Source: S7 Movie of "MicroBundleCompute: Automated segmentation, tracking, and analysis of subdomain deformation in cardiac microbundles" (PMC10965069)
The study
The authors present open-source software that tracks natural image texture in movies of beating engineered heart tissue by optical flow, and computes displacement and strain across the tissue.

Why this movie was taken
It is software output for Example 3 of the "Type 2" data (FibroTUG): human iPSC-derived cardiomyocytes on a soft, aligned electrospun fibre matrix suspended between two PDMS cantilevers (pillars), contracting spontaneously. The grey image is label-free transmitted light (probably brightfield; 23 of the 24 recordings are). It is rotated so the bundle's long axis is horizontal. Each dot marks one subdomain; its colour is the average Green-Lagrange strain Ecc along the horizontal (column) axis. Negative values mean shortening, positive mean lengthening. Zero is mid-blue on the colour bar, not white. The reference is reset at the first frame of each beat. The title prints frame and beat number (frames 63 to 328, beats 0 to 4). Type 2 movies were acquired at about 65 Hz; playback speed is not stated. No scale bar.

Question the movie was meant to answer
How is horizontal strain distributed across the tissue, and how does it change over time within each beat?

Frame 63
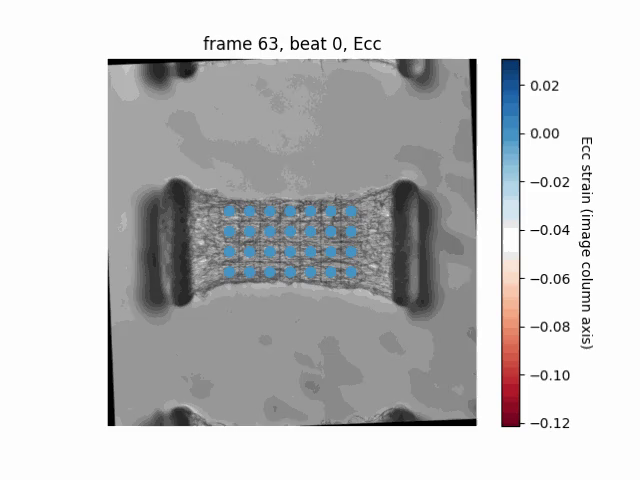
This microtissue is a sheet of human iPSC-derived cardiomyocytes on soft, aligned fibres, slung between two flexible pillars that act as its mechanical load. In such cells, a spontaneous action potential normally opens L-type calcium channels, and the entering calcium triggers further release from the sarcoplasmic reticulum. Calcium binding to troponin lets myosin pull on actin, and sarcomeres shorten. Gap junctions spread excitation from cell to cell. Relaxation follows as SERCA and sodium-calcium exchange clear the calcium, while the bent pillars and stretched matrix recoil. None of that chemistry is imaged here; only its mechanical result is.

The strain map asks whether all regions shorten equally. They need not: cells joined in series share tension, so a strong region can shorten while stretching a weaker or later-activated neighbour.

The tissue is now at the start of beat 0, probably in its diastolic state. Every subdomain reads zero strain, but this frame is the beat's own reference, so the uniformity is imposed and says nothing about resting stress. The inward-curving free edges between the pillars do suggest standing tension, from cell contractility, matrix pre-stress or both. The texture runs mainly from pillar to pillar, so the measured axis should capture most sarcomere shortening, though sarcomeres themselves are unresolved.

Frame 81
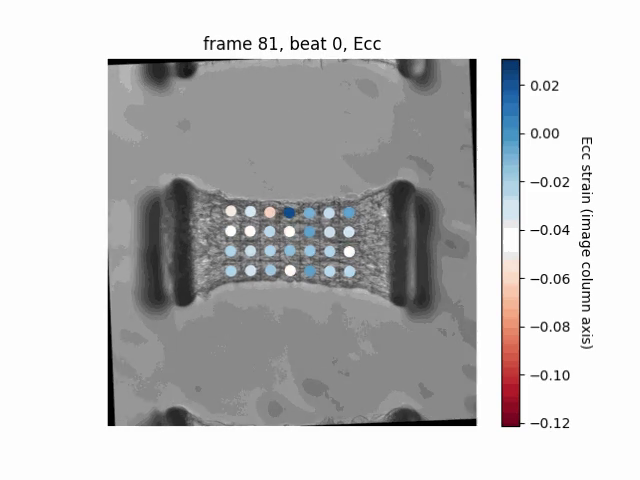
The tissue has left diastole and is contracting. Strain stays near zero for about 14 frames (roughly 215 ms at 65 Hz), which supports the earlier guess of rest. Shortening then begins at frames 77–78, and most subdomains reach about 2–5% by frame 81. Both pillars have been pulled slightly inward, so the cells are bearing load as they shorten. The near-simultaneous onset, with no front crossing the sheet, fits fast gap-junction spread, though a wave lasting only milliseconds would be missed at this frame rate.

Shortening is uneven. Along the upper edge, one region shortens by about 6% while the region beside it, nearer the middle, stretches by just over 2%, as expected if cells that build force early pull out a partner in series. A column just beyond the middle barely shortens in most rows. The pattern was already faintly present at onset and then deepened, so it probably has a local cause. Weaker or fewer myocytes, stiffer matrix, or cells that simply build force later would all look the same so far, and tracking error at the edge remains possible.

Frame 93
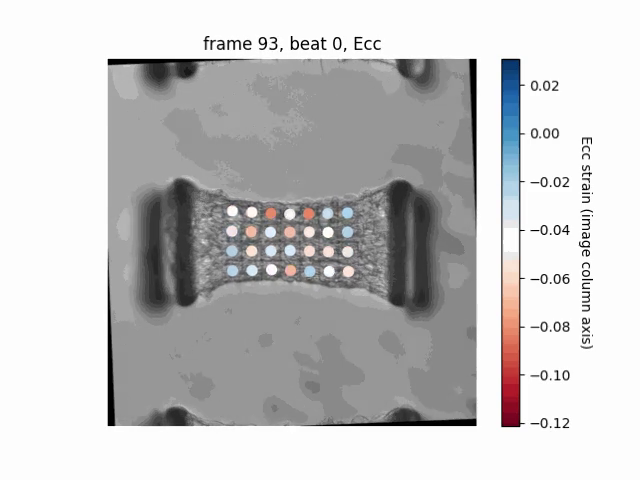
The tissue reaches peak systole and begins to relax. Shortening deepens to about 4–7% in many subdomains by frames 89–91, roughly 200 ms after onset, with the upper-edge hot spot reaching about 11%. By frame 93 most regions are re-lengthening, which suggests that crossbridges are detaching as calcium falls while matrix and pillars recoil. The pillars have given back about a quarter of their deflection but remain well inward, so tension persists.

The middle of the upper edge has gone from stretch to about 5% shortening, and much of the neighbouring column has also caught up, so these cells are mainly late rather than inert. Early partners probably stretched them before their own force rose. In iPSC-cardiomyocyte monolayers the impulse travels at roughly 10 cm/s (PMC7844414), which would cross a tissue a few hundred micrometres long within about one frame. A lag of several frames is therefore too long for ordinary conduction; slower calcium release or force development is likelier, though unmeasured.

Relaxation is staggered too: at frame 93 the late upper-edge site just beyond the middle still holds about 8% shortening, while several regions near the pillars are down to about 2%. Cells releasing early may let still-active neighbours stay short.

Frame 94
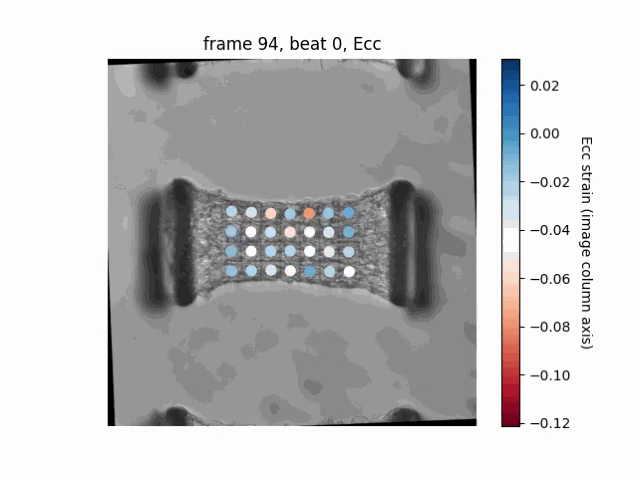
The tissue enters its fast phase of relaxation: in one frame, about 15 ms, nearly every subdomain re-lengthens, many by 1–2 percentage points of strain. That is quicker than the average rise to peak, which took roughly 200 ms. Crossbridges are probably letting go faster than new ones form, so the bent pillars and stretched fibres can pull the cells back out. The pillars appear to move slightly apart, which fits tension falling rather than shortening merely shifting between neighbours.

The earlier staggering persists. Upper regions nearest one pillar are down to about 1% shortening or less, whereas the late site at the upper edge loses under a point and still holds about 7–8%. The other strongly shortened upper-edge site drops from about 8% to 6%. Those late cells probably still hold attached crossbridges, from delayed calcium decline or slower detachment; strain alone cannot separate these, or exclude locally low stiffness.

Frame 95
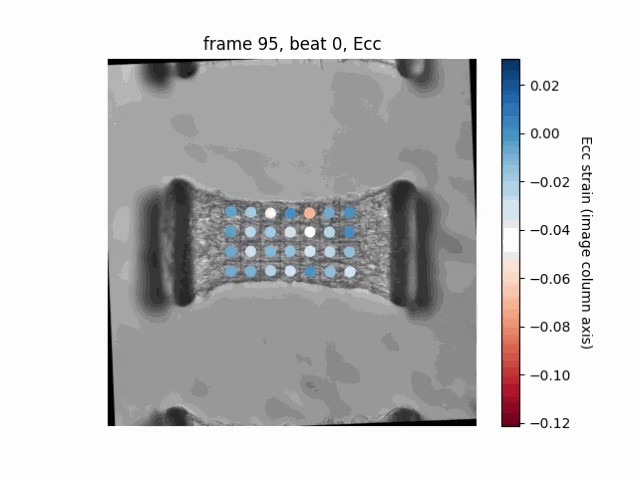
The tissue keeps relaxing fast: in another 15 ms or so most subdomains re-lengthen by about 0.5–2 percentage points, leaving much of the sheet at 1–3% shortening. Subdomains nearest the pillars lead, and the two upper ones at one end are back near their starting length. Recoil of pillars and matrix probably still drives this.

The middle of the upper edge, the last to shorten, is among the first to let go: it drops from nearly 2% shortening to about zero, between two neighbours still short by about 4% and 7%. Late shortening therefore need not mean late release. Those neighbours are probably helping to pull it out, a give-and-take within one tissue rather than uniform recoil. In rat heart trabeculae, faster stretch during relaxation hastens crossbridge detachment (PMC10911597), so such pulling could speed its release.

The late site just beyond the middle again loses under a point, and the subdomain beneath it stays near 4%. The lag therefore spans adjoining cells in the upper tissue, which makes a single-point tracking error less likely.

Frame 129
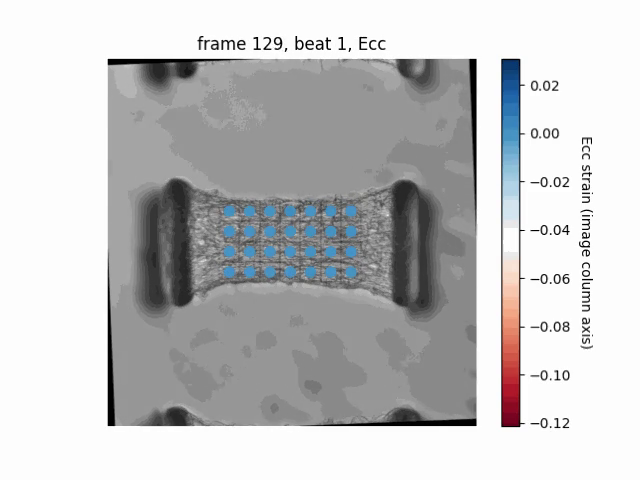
The tissue completes relaxation and rests in diastole, with no new contraction by frame 129. Fast release ends by frame 101, about 90 ms after frame 95: most subdomains are near their starting length and the pillars have sprung back apart. The late upper-edge site has dropped from about 7% shortening to roughly 2%, so its cells did release, only later.

Recovery is not perfectly uniform. Through frame 112, one upper corner near a pillar reads about 3% stretch, while the subdomain beneath the late site stays about 2% short. Active crossbridges should keep declining over those 170 ms, so this plateau more likely reflects tracking drift or passive rearrangement. That weakens my earlier argument against tracking error there.

The return to uniform zero by frame 118 is the beat 1 reference reset, but its steadiness to frame 129 shows real quiet. Calcium is probably low while spontaneous pacemaker currents, not seen here, bring the cells toward their next action potential.

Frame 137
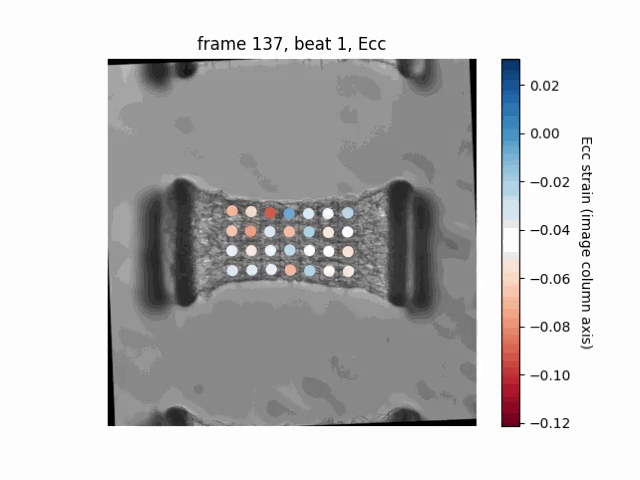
The tissue fires its second contraction, and the spatial pattern of beat 0 returns, so the unevenness belongs to this tissue rather than to one beat. Clear shortening first appears at frame 131, about 53 frames after the previous onset, giving roughly 0.82 s per cycle, or near 73 beats per minute. By frame 137 most subdomains have shortened by 3–7% and both pillars are again bent inward.

The middle of the upper edge is stretched to just over 2% by frame 134, then reverses to slight shortening by frame 137, while its neighbour keeps deepening to about 9%. Because that neighbour has not let go, the stretched cells are probably now building force of their own, which supports the late-activation reading. The column just beyond them also lags, reaching only about 2–4%.

Repetition after a fresh reference argues against random tracking noise, though a texture-linked bias could recur. The cause, whether slower calcium release or weaker sarcomeres, remains unresolved.

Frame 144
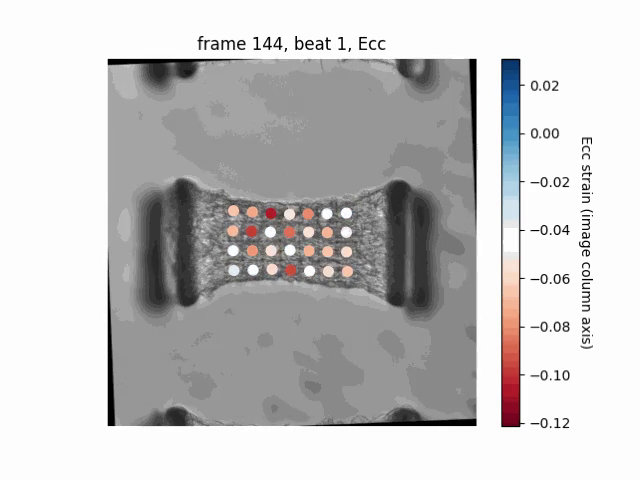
The tissue reaches peak systole in beat 1, about 150–200 ms after onset, much as in beat 0. Shortening deepens quickly up to about frame 141 and then levels off with most subdomains at 4–8%. The upper-edge hot spot reaches about 11%, and two others reach 9–10%. Both pillars are pulled slightly further inward, so tension has risen too. The plateau probably marks a near balance between crossbridge pull and the resistance of pillars and matrix.

The plateau is not still inside. The upper-edge middle goes from about 1% to 5–6% shortening, and the late site beside it from about 3% to 8%, still deepening at frame 144. Meanwhile the hot spot eases slightly and the lower corner nearest one pillar starts to lengthen. The late cells are therefore probably still building force as earlier partners begin to yield, passing shortening along the series. Their catching up again favours delay over permanent weakness, but calcium and force are not measured here.

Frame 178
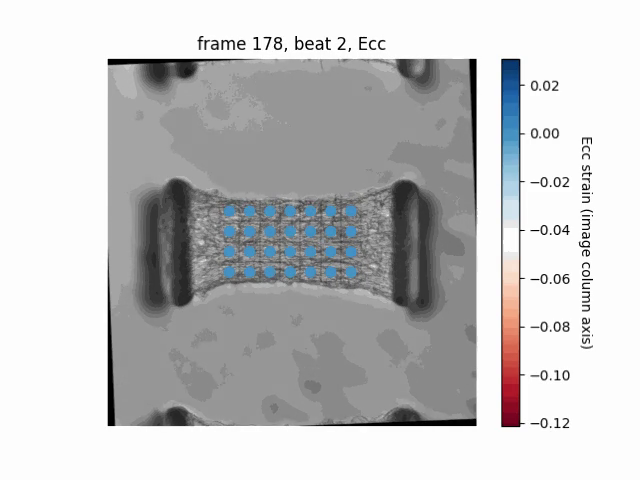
The tissue relaxes from its second contraction and returns to diastole, with the same staggered release as in beat 0. Within about 90 ms of frame 144 most subdomains are back within 2% of starting length and the pillars have sprung apart. The upper-edge hot spot falls from about 11% to 1–2% shortening, yet the late site still holds about 5%, and the cells in the next row about 3%. The upper-edge middle next to the late site slightly overshoots resting length, then loses that stretch by frame 155 as the late site lets go. Crossbridges persisting in the late cells probably pulled it out.

From frame 155 to 167 the same residuals reappear: just over 2% stretch at one upper corner, about 2% shortening beneath the late site. A real deformation of that size, added every beat without recovery, would soon distort the sheet, so tracking bias is now likelier than passive rearrangement. After the beat 2 reset, strain stays near zero through frame 178: true rest before the next action potential.

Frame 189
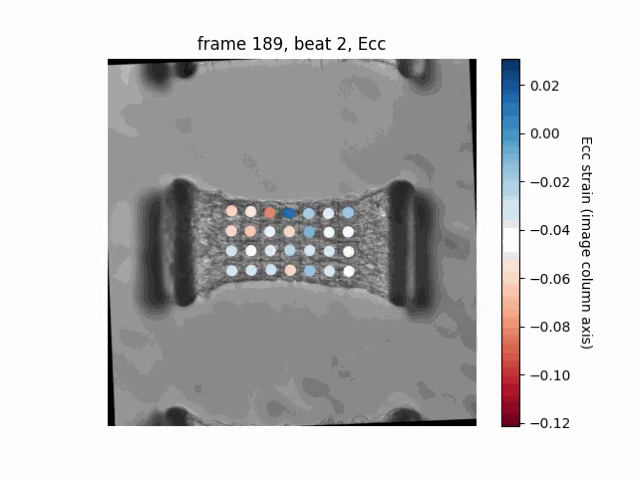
The tissue fires its third contraction on schedule. Strain stays at zero through frame 183 and shortening appears at frame 184, about 53 frames (0.82 s) after the previous onset. With only two intervals to compare, this suggests a steady pacemaker and excitation that captures the whole sheet each time. By frame 189 most subdomains are 3–6% short and the pillars are again drawn inward.

The order of recruitment also repeats. The upper-edge middle is stretched to about 3% by frame 187, then falls to about 1–2% by frame 189 while the hot spot beside it deepens from about 5% to 8%. Its cells are therefore probably generating force of their own against a neighbour still pulling.

The column just beyond the middle lags, staying near zero at frame 185. In two lower rows, cells immediately beside it shorten early, so the late cells seem to be giving length to local partners. Mistracking at a shared boundary could produce similar opposite-signed pairs.

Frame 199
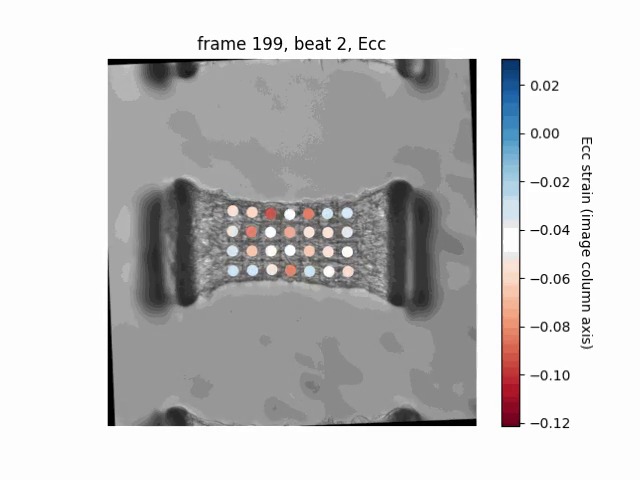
The tissue reaches peak systole in beat 2 around frames 196–197, roughly 190 ms after onset, then starts to relax. The upper-edge hot spot deepens from about 8% to 11% shortening and most subdomains reach 4–8%, with peak timing and amplitude close to the earlier beats. By frame 199 the hot spot is back to about 9% and cells near both pillars are re-lengthening, yet both pillars remain drawn in slightly further than at frame 189, so the tissue is still bearing load.

The late site just beyond the middle goes from about 2% to 8% and holds there while the hot spot yields. The cells in the row beneath it also hold, and those in the third row yield by less than a point, so in these cells late force build-up and late release could share a cause, such as a slower calcium transient.

The lowest subdomain of that column behaves differently. It also shortens late, stays near 4% until frame 197, but is already down to about 3% at frame 199 along with the early cells. Late shortening and late release therefore do not always go together; local weakness there, or a paired tracking bias, would also fit.

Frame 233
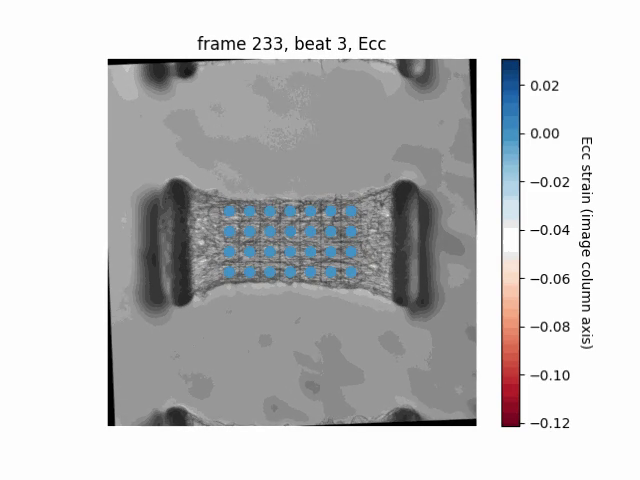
The tissue relaxes from its third contraction and is back in diastole. Within about 90 ms of frame 199, most subdomains return to within about 1% of starting length, including the upper-edge hot spot, which drops from about 9% shortening, and the pillars have sprung apart.

The late cells just beyond the middle trail again. At frame 201 the upper-edge site still holds about 7% and the two rows beneath it about 4%, while the lowest row has fully released. By frame 205 the upper-edge site keeps about 3–4%; the next row is within half a point of its recurring 2% residual. This supports confining slow release to the upper rows, probably through a gradient in calcium clearance or crossbridge detachment. The upper-edge site falls to about 1% by frame 210, with its pillars already recoiled.

The corner stretch and the shortening beneath the late site settle by frame 210, then stay flat through frame 222. Neither slow recoil before the reset nor recovery after it is visible, strengthening the tracking-bias reading. Quiet through frame 233 fits a next beat near frame 237, if the rhythm holds.

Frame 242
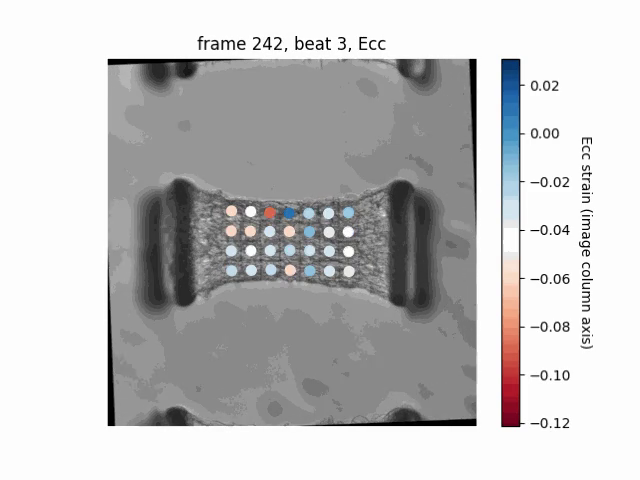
The tissue fires its fourth contraction exactly when predicted. It rests through frame 236 and the first slight shortening appears at frame 237, about 53 frames (0.82 s) after the last onset. A third similar interval strengthens the case for a regular pacemaker, although its location remains unknown.

By frame 239 cells near both pillars are shortening while the column just beyond the middle stays near zero. This pattern does not resemble a simple front sweeping from one end. By frame 242 most subdomains are 2–6% short and both pillars are drawn inward, so the cells are again working against load.

The upper-edge middle is pulled out to more than 2% by frame 241, then drops to near 1% stretch one frame later, even as the adjacent hot spot deepens from about 7–8% to 9%. Its cells are probably starting to resist with their own crossbridges some 60 ms after the sheet's onset. A delay that recurs this consistently suggests a fixed local property, such as slow calcium release or myofilament activation, which strain alone cannot distinguish.

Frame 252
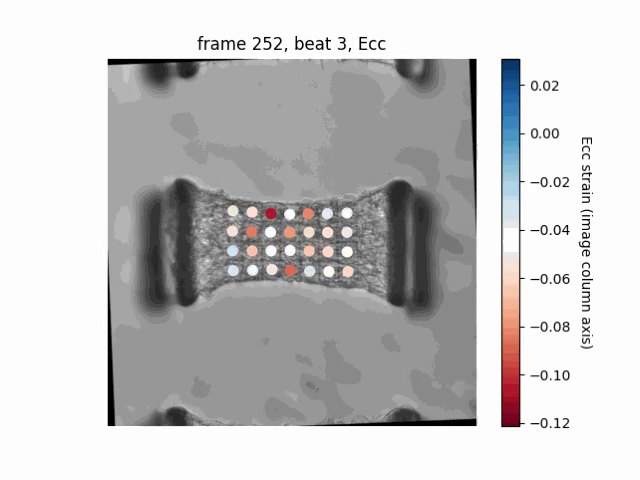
The tissue reaches its fourth systole and begins to relax. Most subdomains peak at 4–8% shortening around frames 249–250, again about 200 ms after onset, and the upper-edge hot spot reaches about 12%. Shortening is fastest up to frame 247 and then levels off, probably as crossbridge pull comes close to balancing the load from pillars and matrix. The pillars are still drawn further in than at frame 242.

By frame 252 the early sites yield first. A strongly shortened site in the second row eases from about 10% to 8%, and cells beside the same pillar release by 1–2 points. The late upper-edge site has deepened from about 2% to 8% and holds, while the middle site beside it goes from slight stretch to 4–5% shortening.

The sites that shorten most are not the slowest to yield, which weakens local softness as the sole explanation of the lag. Late release does not simply follow late shortening either: in earlier beats the middle site, the last to shorten, let go with the first. The site just beyond it is late in both, which a delayed or prolonged calcium transient or slower crossbridge cycling would explain. The middle site may instead be governed by its neighbours' pull. Neither calcium nor crossbridges are imaged.

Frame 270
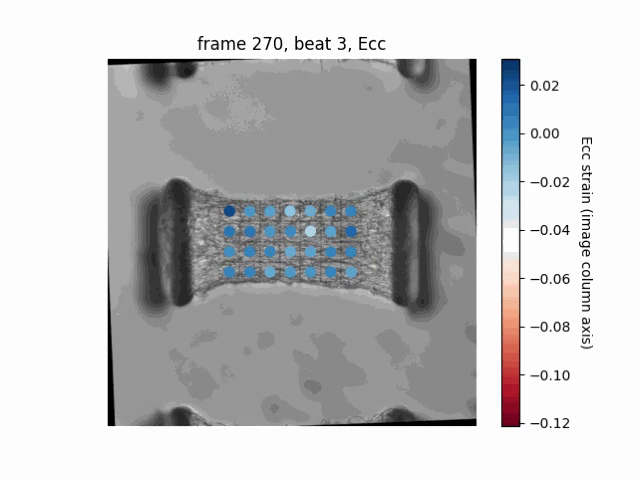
The tissue relaxes from its fourth contraction, mostly within about 45 ms. By frame 255 most subdomains have gone from 4–8% shortening to about 0–2.5%, the upper-edge hot spot has fallen from about 11% to 4–5%, and the pillars are recoiling. Force is probably collapsing across the sheet as crossbridges detach, leaving the elastic load to pull the cells out.

The late upper-edge site trails again, at about 6% at frame 255, 3% at 258 and near 1% by 261–264. The middle site beside it is back at resting length by 255, then settles about 1% short as the late site releases, probably because it is no longer being pulled.

The cells just beneath the late site settle about 2% short and stay there through frame 270, the recurring probable tracking bias. Allowing for that offset, they still held roughly two-thirds of their own peak shortening at frame 255, when the sheet as a whole held under a third, so they too release late, though they finish sooner than the upper-edge site. The third row falls from about 3% to under 1% over the same few frames, a briefer lag. Otherwise the tissue is quiet, in diastole.

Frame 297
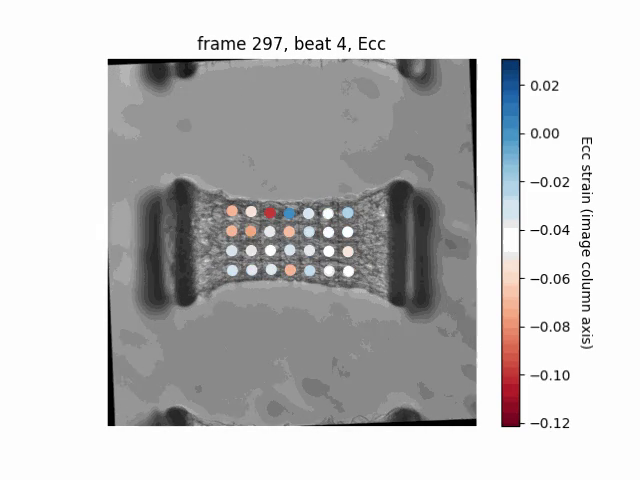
The tissue fires its fifth contraction when the earlier rhythm predicts. It rests through frame 290, shortening appears at frame 291, and by frame 293 most subdomains are already 1–4% short. The fourth interval is therefore about 54 frames (0.83 s), which again fits regular pacemaking with capture of the whole sheet. By frame 297 most have reached 3–7% and both pillars are drawn inward.

The upper-edge middle is stretched to nearly 3% at frames 293–294, then returns to about resting length while the hot spot beside it deepens from about 4% to 10%. The late column goes from nearly zero to 3–4%. Despite this unevenness, each row averages roughly 4–5.5% shortening, as expected for parallel strands tied to the same pillars: cells in series redistribute length within a strand while the shared load limits its total.

The residual strains hold through frame 275, and no recovery follows the reset, which again favours tracking bias.

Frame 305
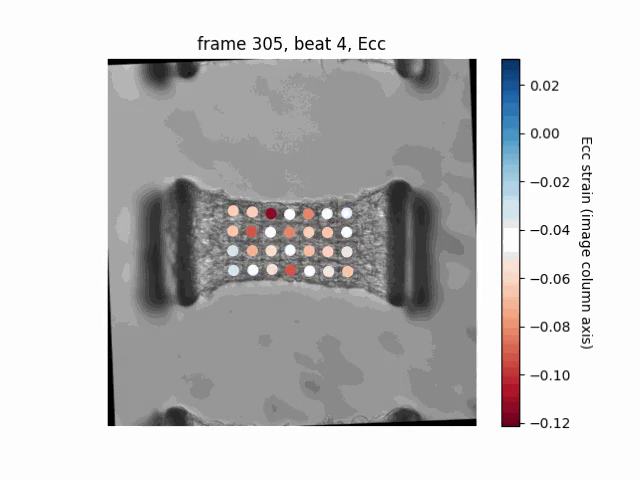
The tissue reaches its fifth systole, and its cells begin to hand shortening from early regions to late ones. The hot spot deepens from about 10% to 12% by frames 300–301, holds to frame 303, then eases by about half a point at frame 305. Several subdomains beside the nearer pillar also start to lengthen, by about a point, while most of those by the opposite pillar hold near their peak. Both pillars are still further in than at frame 297 and have given back only about 5% of their peak deflection, so this is mainly redistribution under sustained load, with tension just starting to fall.

The late upper-edge site climbs steadily from about 3% to 8% shortening and has not yet yielded. The middle site beside it gains most of its shortening between frames 298 and 302, reaching 4–5%.

Averaged over the sheet, peak shortening is about 6% in all five beats, with no strong–weak alternation. That suggests each beat releases and reclaims about the same amount of calcium, although calcium was not imaged. Only the hot spot creeps up, from about 11% in the first three beats to 12%, a local change too small to separate from tracking error.

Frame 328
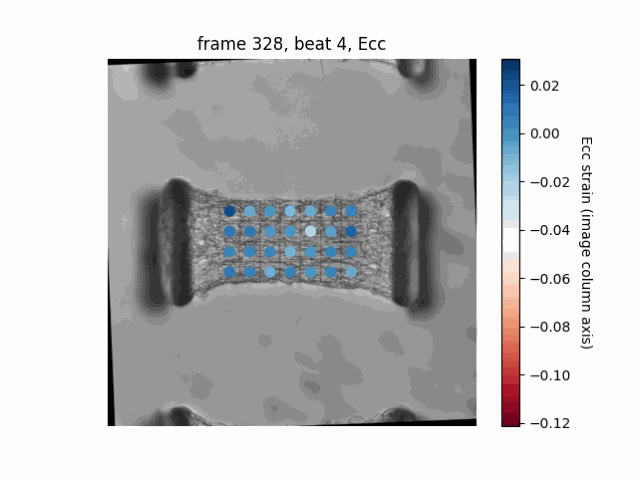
The tissue relaxes from its fifth contraction and ends the movie in diastole. Within about 60 ms most subdomains re-lengthen to 0–2.5% shortening, the hot spot falls from about 11% to 3–4%, and the pillars spring most of the way apart. Force has probably collapsed as crossbridges detach, letting the elastic load pull the cells out.

The late upper-edge site again trails, holding about 6% at frame 309, 2% at 313 and 1% at 317. The middle site beside it, last to shorten, is already at or slightly beyond resting length at 309, then settles just short of rest as this pull fades. Cells beneath the late site level off near 2% shortening. Even allowing for that recurring residual, they still hold about half of their own shortening at frame 309, when the sheet holds about a fifth, so slow release involves the upper two rows and is longest at the edge.

Strain stays flat to frame 328, as expected before a next beat near frame 344. All five beats share this pattern, pointing to fixed local differences in force development and relaxation, whose molecular cause strain alone cannot identify.

